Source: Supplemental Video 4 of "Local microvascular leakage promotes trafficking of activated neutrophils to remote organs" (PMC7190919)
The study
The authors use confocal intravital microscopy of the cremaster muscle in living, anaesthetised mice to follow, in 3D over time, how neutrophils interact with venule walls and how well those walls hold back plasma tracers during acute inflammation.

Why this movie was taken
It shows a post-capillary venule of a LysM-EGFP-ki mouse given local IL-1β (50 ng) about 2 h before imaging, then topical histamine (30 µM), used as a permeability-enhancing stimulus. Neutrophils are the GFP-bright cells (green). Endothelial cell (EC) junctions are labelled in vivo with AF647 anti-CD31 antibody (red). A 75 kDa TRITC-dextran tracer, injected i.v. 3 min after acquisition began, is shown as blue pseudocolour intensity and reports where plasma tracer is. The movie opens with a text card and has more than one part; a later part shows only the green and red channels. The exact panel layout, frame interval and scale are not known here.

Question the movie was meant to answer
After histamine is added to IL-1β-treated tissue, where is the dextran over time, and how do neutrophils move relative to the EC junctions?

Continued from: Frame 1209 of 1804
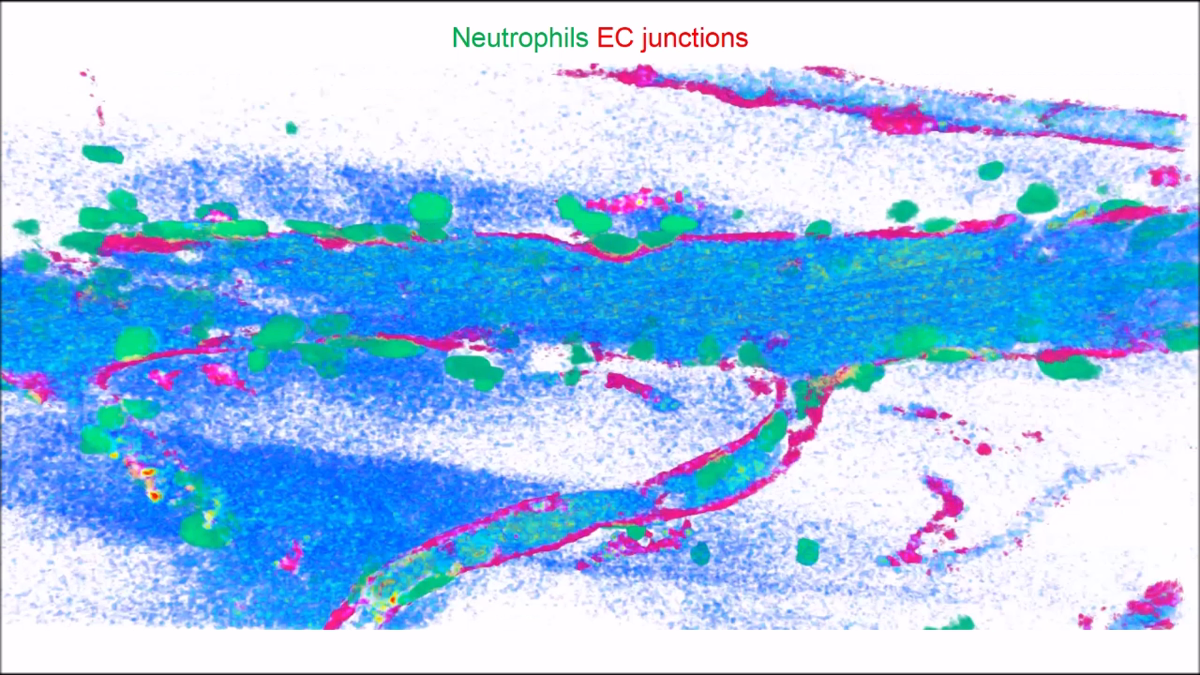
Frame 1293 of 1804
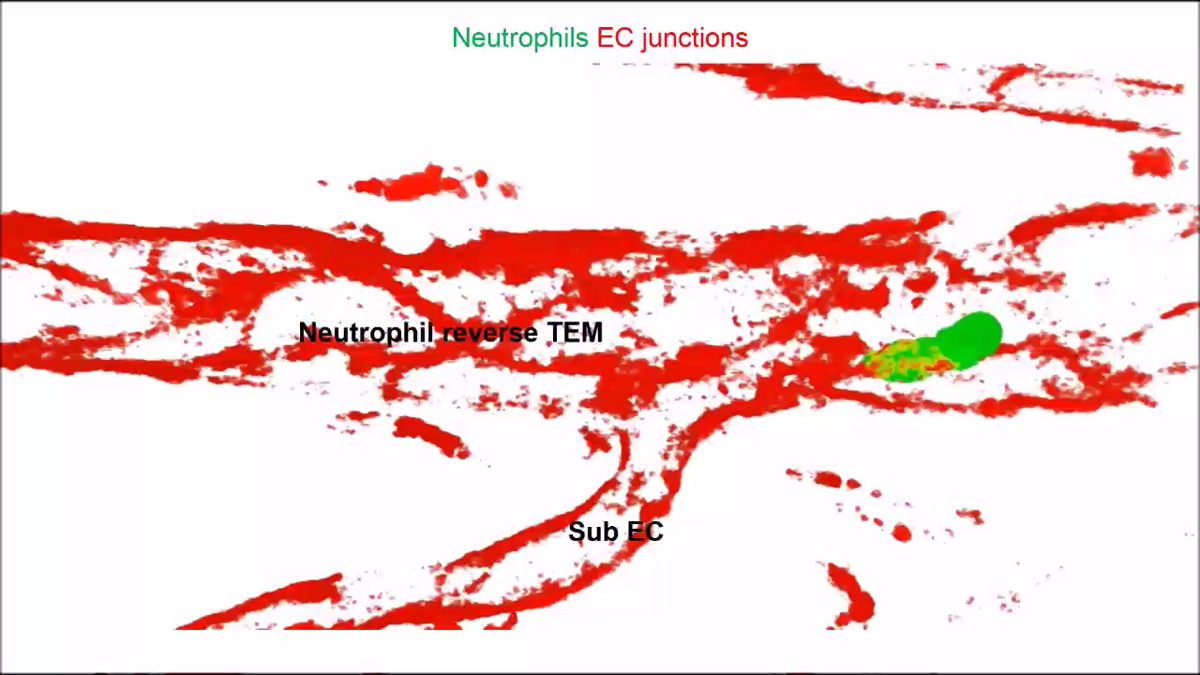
The venule and its neutrophils are essentially frozen at one moment here: dextran is removed even from the lumen, then all neutrophils but one, so neither is biological loss. This supports my view that the earlier tracer drop was a display change.

Without the tracer, CD31 appears as a mesh across the face of the venule, with junctional borders around unlabelled endothelial cell bodies. Many neutrophils lay among these borders, so my impression that they sat mostly outside the vessel edges was partly dextran masking.

The selected neutrophil lies at the main venule's wall just beyond the larger branch. It is elongated, with one end speckled by CD31 and the other rounded and clear of it. The authors label it sub-endothelial; the speckled end is probably covered by, or embedded in, junctional endothelium. The two-lobed shape would suit a cell squeezing through a narrow opening, but which end faces the lumen is unresolved. It keeps its shape and position, so this is a starting point for reverse TEM, not evidence of it.

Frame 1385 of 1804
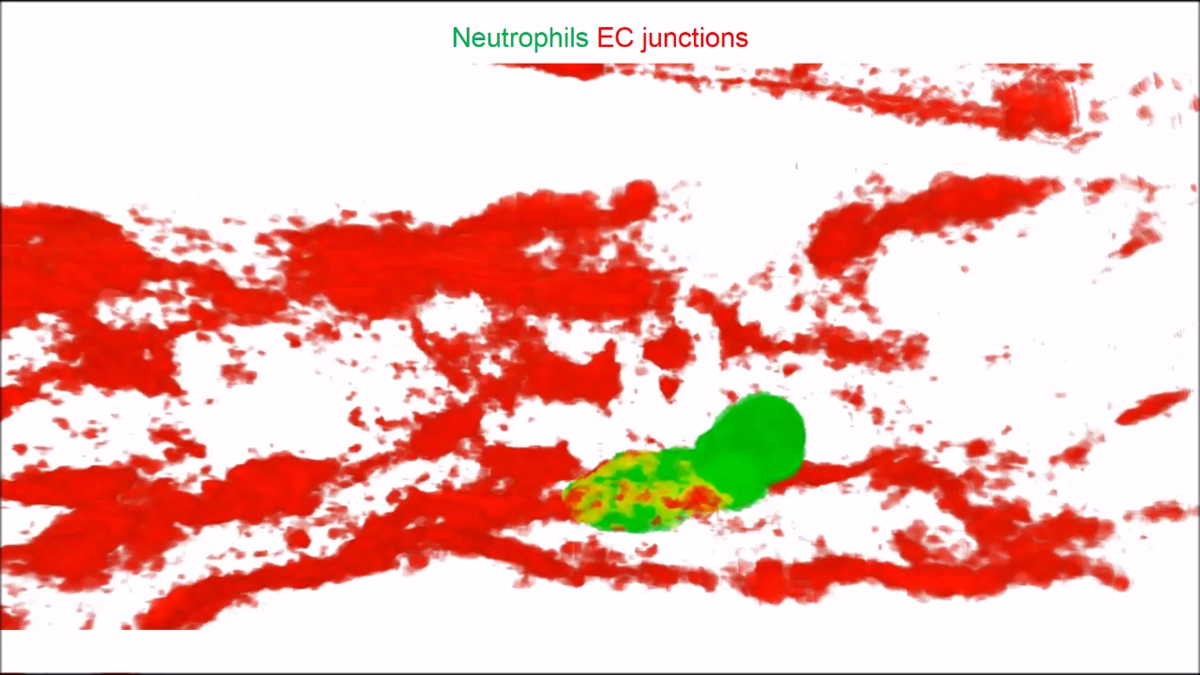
The neutrophil is still held at one moment, with no sign of crossing: it and the CD31 mesh enlarge together, then tilt together as the view turns, so nothing here is crawling. The closer view does refine its position.

One lobe is overlaid by patches of CD31, densest near the waist, while the other is smooth and free of it. One neutrophil therefore probably spans the endothelial layer, with its waist where the cell is squeezed through a junctional opening. As the view tilts, the clear lobe shifts away from the CD31 strand beside it, suggesting that they lie at different depths.

If the wall is seen from the lumen, as "Sub EC" would imply, the covered lobe is beneath the endothelium and the clear lobe already protrudes lumenward. Seen from outside, the sides would swap, and labelled antibody bound to the neutrophil could mimic cover. Direction needs later time points.

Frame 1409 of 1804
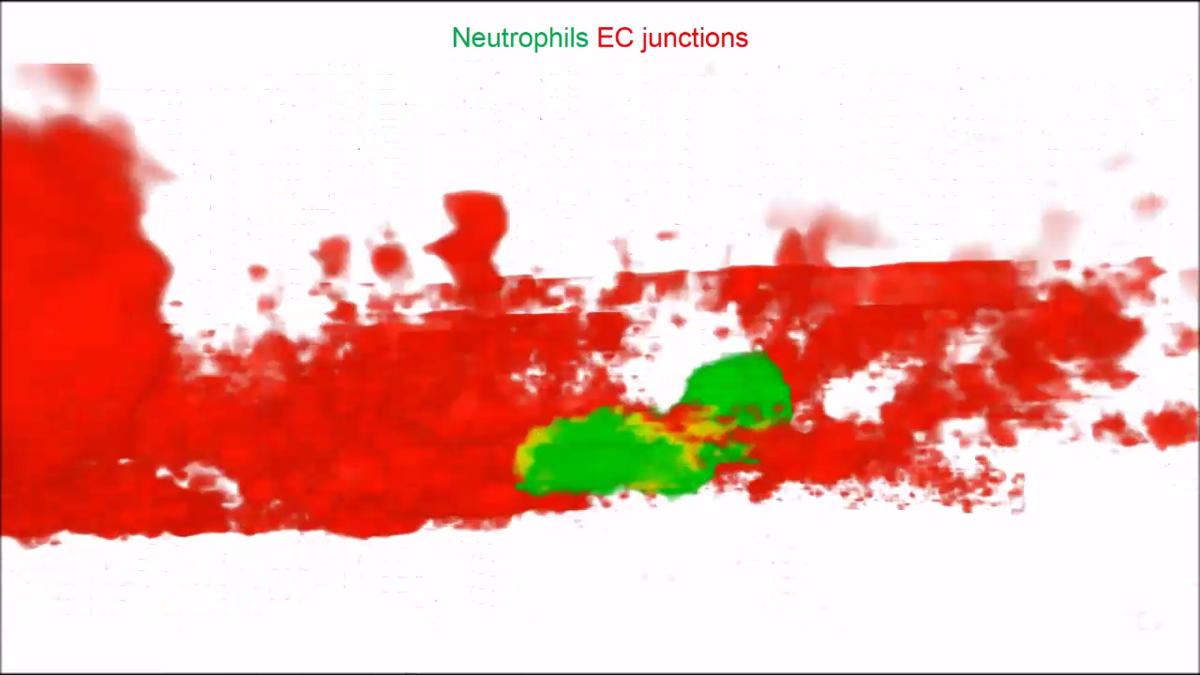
The neutrophil is probably straddling the endothelial layer, with one lobe on each side of it and its waist in the junctional opening. It is still held at one moment, and only the viewpoint moves, swinging past the wall's edge to its opposite face. The cover then swaps: the lobe that was patched with CD31 becomes largely smooth and exposed, while the previously clear lobe gains CD31 patches and ends up partly behind the wall. CD31 remains concentrated around the waist in both views. Antibody coating the neutrophil would not switch sides this way, so I now favour true endothelial cover.

The new face is probably the tissue side, because a large CD31-bearing mass, likely the side branch, comes into the foreground. That would put the newly exposed lobe beneath the endothelium and the other in the lumen, agreeing with the authors' "Sub EC" label. Forward and reverse TEM share this pose, so the cell's direction is still unknown.

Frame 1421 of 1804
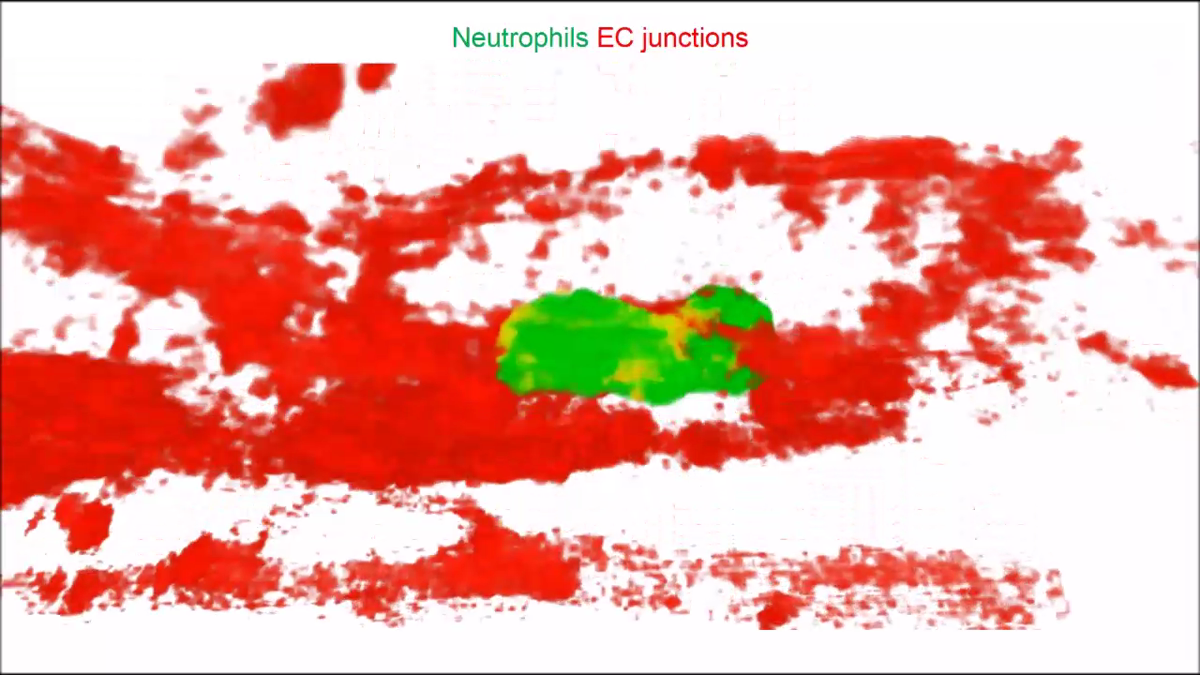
The neutrophil still seems to straddle the endothelium at a single held moment. The cell and the CD31 mesh turn as one, so the smaller lobe's apparent shrinkage is it passing behind the wall, not retraction or crossing. The larger lobe now faces us almost bare, while CD31 strands cross the waist and part of the smaller lobe. This continued exchange of cover supports junctional endothelium lying between the two lobes.

As the turn opens, another CD31-bearing sheet separates from the neutrophil's wall and appears to lie behind it. If this is the opposite venule wall, the lumen lies between, the partly hidden lobe projects into it, and the bare lobe is sub-endothelial, strengthening my earlier orientation. A separate vessel behind would weaken that.

The unlabelled spaces around the cell may be endothelial bodies between junctions, so they are not evidence of open pores. The direction of migration remains undetermined.

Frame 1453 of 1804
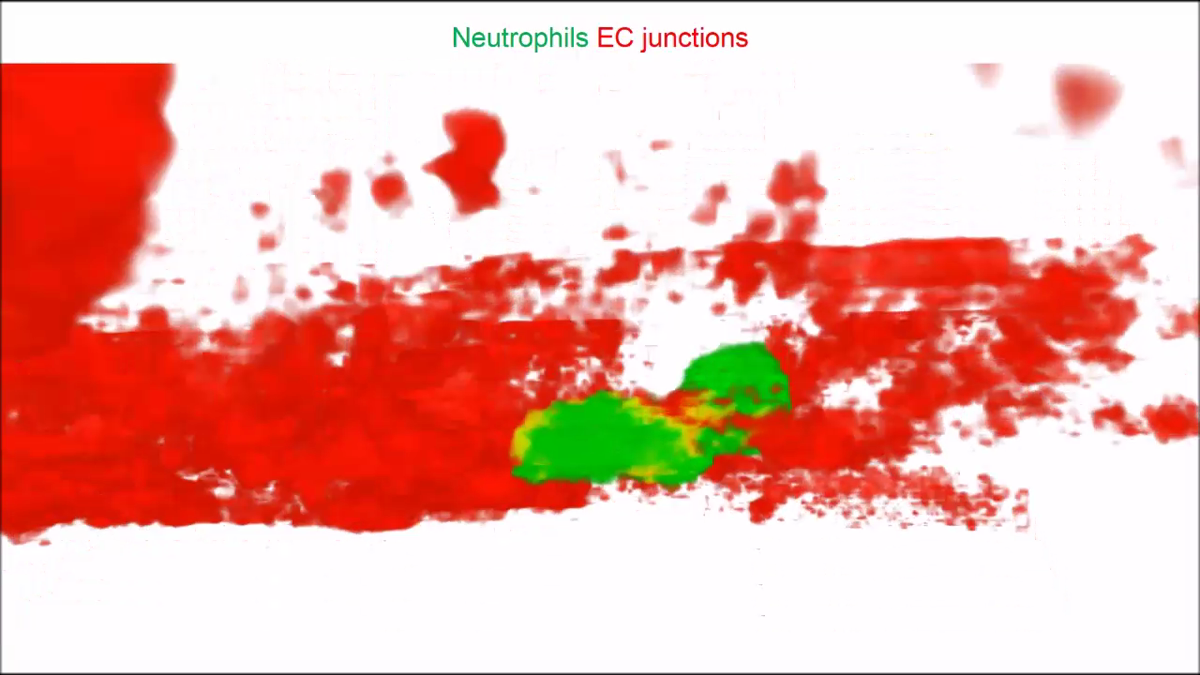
The neutrophil is still held at one moment with its body across the endothelium, and nothing here shows it crossing. The view rocks slightly, returns to the same cell outline and CD31 mesh, and then swings back toward the wall's edge, so the smaller lobe's re-emergence is a change of viewpoint, not a protrusion growing.

The return turn does support straddling. The smaller lobe rises clear of the CD31 strands that partly hid it, while the larger lobe stays mostly bare and strands still cross the waist between them. A neutrophil lying flat on one face of the wall would be less likely to show this, whereas one gripped by junctional endothelium at its narrowest point would.

The second CD31 sheet closes up behind the neutrophil's wall as the angle changes, confirming that it lies at another depth. It could be the opposite venule wall or a neighbouring vessel, so the lumenal side remains probable, and the direction of migration unknown.

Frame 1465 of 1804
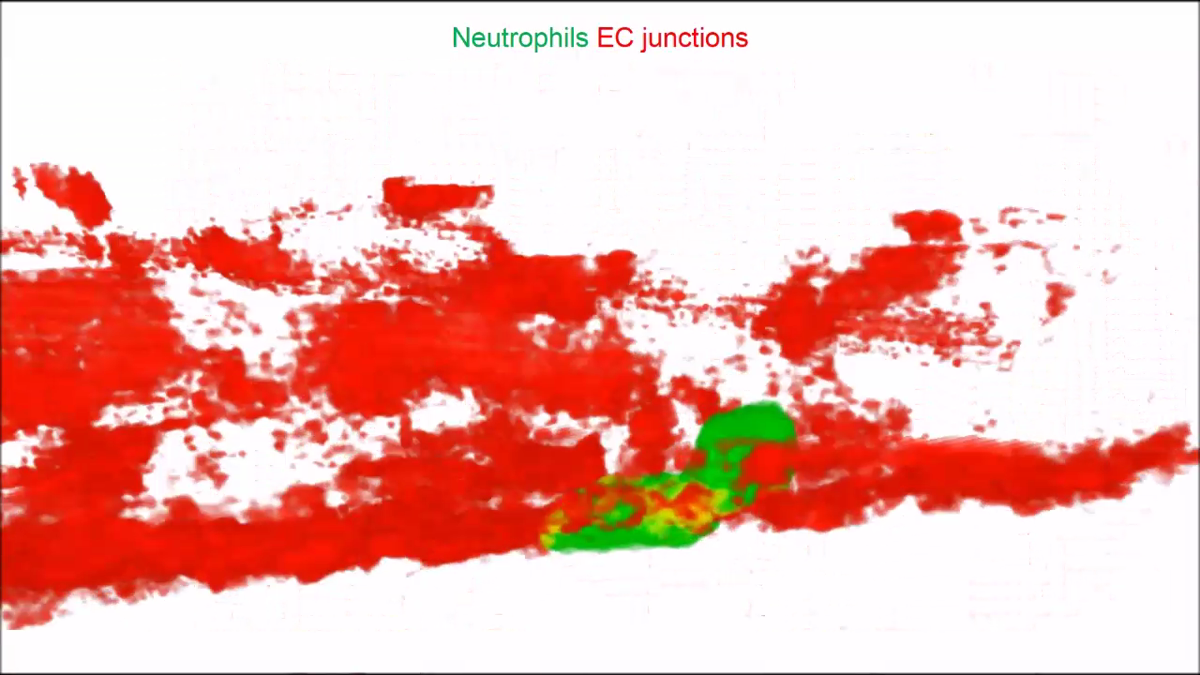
The neutrophil still spans the endothelium at what appears to be one held moment. The cell and the CD31 mesh turn together, so its altered outline is no sign of migration. The turn passes the wall's edge and brings back the opposite view: CD31 patches spread over the previously bare larger lobe, leaving it exposed mainly along the margin facing away from the vessel. The smaller lobe rises on the other side, toward the rest of the venule, with its tip clear and a CD31 patch across its lower part.

This near-profile view is the best support so far for the authors' "Sub EC" label. The larger lobe probably lies beneath the endothelium, while the smaller one projects lumenward through a junctional opening at the CD31-rich waist. CD31 on both lobes means the boundary is not cleanly resolved, and an overlying strand could account for the patch on the smaller one. The pose suits either direction of crossing, so reverse TEM still needs later time points.

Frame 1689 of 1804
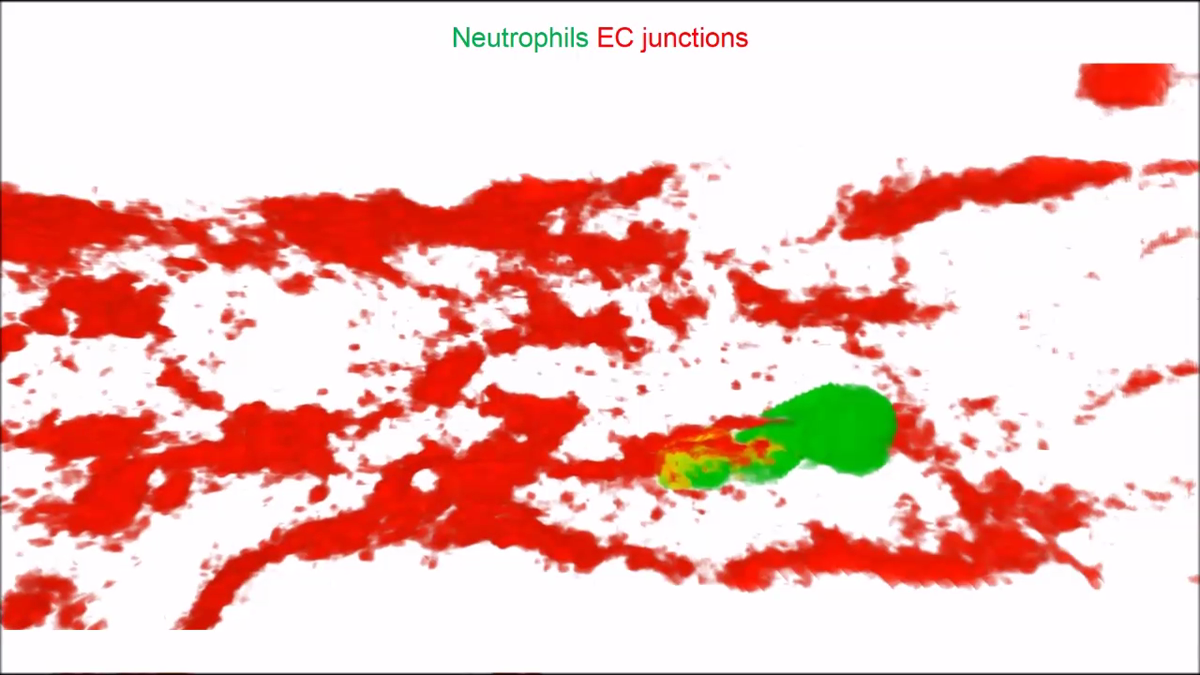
The neutrophil is now moving its body from beneath the endothelium toward the lumen, the first direct support here for reverse TEM. The viewpoint has settled and the CD31 mesh shifts only slightly, so the cell's changes now reflect real motion. The cell first goes the other way: over the first volumes the exposed lobe shrinks by nearly half while the CD31-covered lobe broadens by about a quarter, as if more of the body were passing outward beneath the endothelium. It then reverses. The exposed lobe regains its size and advances along the venule as the covered lobe loses more than half of its area and narrows to a tail, still streaked with CD31. This takes about eight volumes, or roughly eight minutes if they are a minute apart as in the clocked part. The reciprocal change fits cytoplasm flowing through the junctional opening, probably driven by actomyosin contraction at the rear, with blood flow possibly pulling on the exposed part.

A CD31 strand becomes visible where the covered lobe withdrew, perhaps junctional endothelium closing behind it. The direction depends on the exposed side being the lumen, which the earlier turn and the "Sub EC" label support. Passage is incomplete: the tail remains covered, and the cell has not detached.

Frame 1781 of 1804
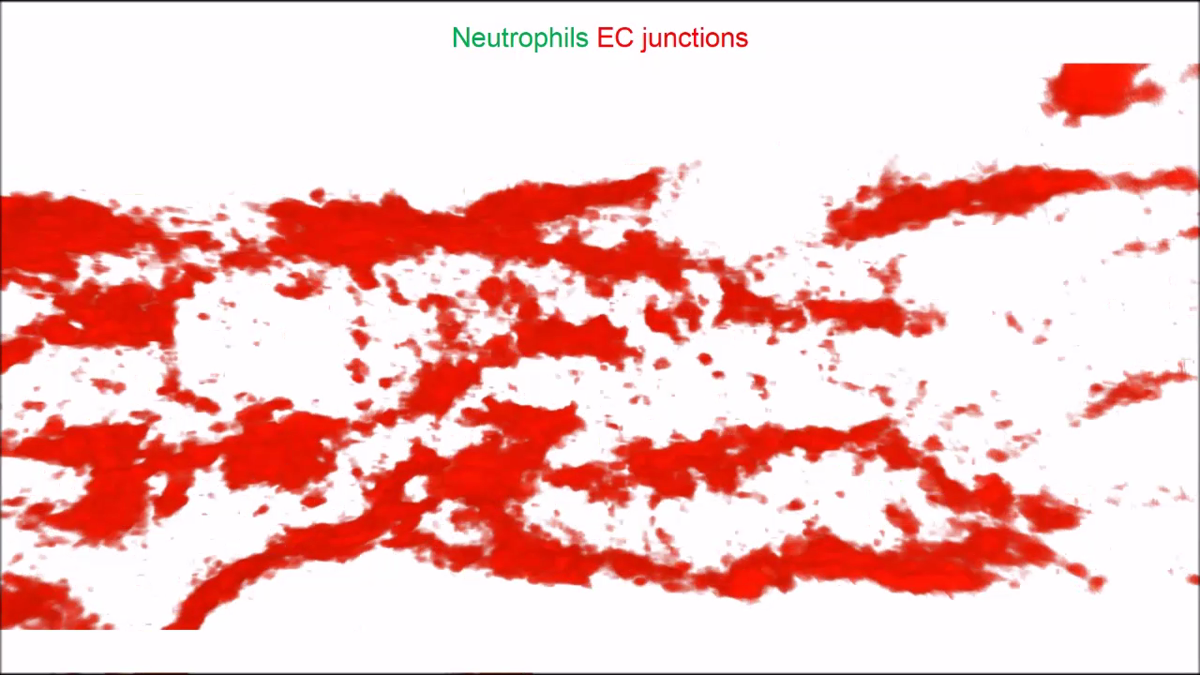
The neutrophil completes its withdrawal through the endothelium and is probably carried off by the blood, the strongest support here for reverse TEM. Its CD31-streaked rear shrinks stepwise over four volumes from a short tail to a small point, while the exposed body, already near full size, rounds into a teardrop. This suggests that the rear was the last part gripped by the junction, with actomyosin contraction likely squeezing it free. The cell then vanishes between one volume and the next after that gradual retraction, as expected if flow swept away a cell released into the lumen; crawling into tissue should have left it visible nearby. If the volumes are about a minute apart, the whole passage took roughly twelve minutes, while the tissue was still full of leaked dextran.

The departure itself is not seen, and this neutrophil was displayed in isolation, so an end to its tracking could also remove it.

CD31 now forms a nearly continuous strand where the cell lay, with no obvious gap at the exit point. The junction has probably closed behind it, although much of this strand may simply have been hidden by the body, and barrier function cannot be judged without dextran.

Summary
Endothelial junctions in this IL-1β-inflamed venule must hold back plasma while letting neutrophils through. Neutrophils already crowded the wall at the start, and some were in the tissue. Dextran filled the lumen in the first volume after injection and was interstitial by 4:07, so some leak may have preceded histamine. After histamine was announced at about 5:40, tissue dextran began to rise at 7:20 and flooded the interstitium by 8:36. It peaked at about 12–13 minutes, fell clearly by 32:56 and was nearly gone by 57:16, while the lumen stayed filled. This suggests that the junctions, probably loosened through H1 signalling, had re-sealed and washout or lymph removed the tracer. Perivascular cells, probably macrophages, retained dextran. Neutrophils kept moving along and away from the wall until 1:00:06. The later, unclocked part returns to the 8:36 volume. There, one neutrophil straddled the endothelium, first sank further beneath it, then reversed: its covered rear shrank as its exposed body regained size, and it disappeared, probably into flow.

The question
The movie answers this partly. Dextran location is clear: mainly luminal just after injection, widespread in tissue at 8:36–9:33 (frames 561–569), clearing by 32:56 (frame 793) and again mostly luminal, plus in tissue cells, by 57:16 (frame 1021). Histamine's share is less certain, because tracer was outside before the label and this movie has no IL-1β-only control. However, another IL-1β-treated venule of the study (Supplemental Video 5) kept dextran luminal for about 15 minutes until histamine, which favours histamine as the main cause. Neutrophils line the junctions and move into tissue (frames 793–1049), but individual forward crossings are not resolved. One cell spans the junctional layer (frames 1385–1465) and withdraws toward the probable lumen (1561–1781). This supports reverse TEM in a single cell, probably during the leak, but release into blood is inferred, and whether leak caused it is not tested.

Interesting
1. Elongated or branched perivascular cells concentrate dextran as their surroundings clear (frame 793). They may be macrophages limiting the spread of leaked plasma. Uptake is fairly certain, identity less so. Test: label CD206 or Lyve1, then deplete the cells and measure clearance.

2. The small side branch is ringed by neutrophils, and tissue beside it nearly matched luminal dextran at the leak's peak. Neutrophil crossing and leak may share weak junctions there, though muscle-fibre spaces also shape tracer spread. Confidence is low. Test: map leak and crossings across many vessels, with and without neutrophil depletion.

3. The returning neutrophil stays pinched at a CD31-rich waist and leaves a nearly continuous strand with no obvious gap. The junction may grip the rear and close promptly, although the body may simply have hidden the strand. Confidence is low to moderate. Test: image VE-cadherin reporter mice at higher speed with dextran, and inhibit neutrophil myosin II.

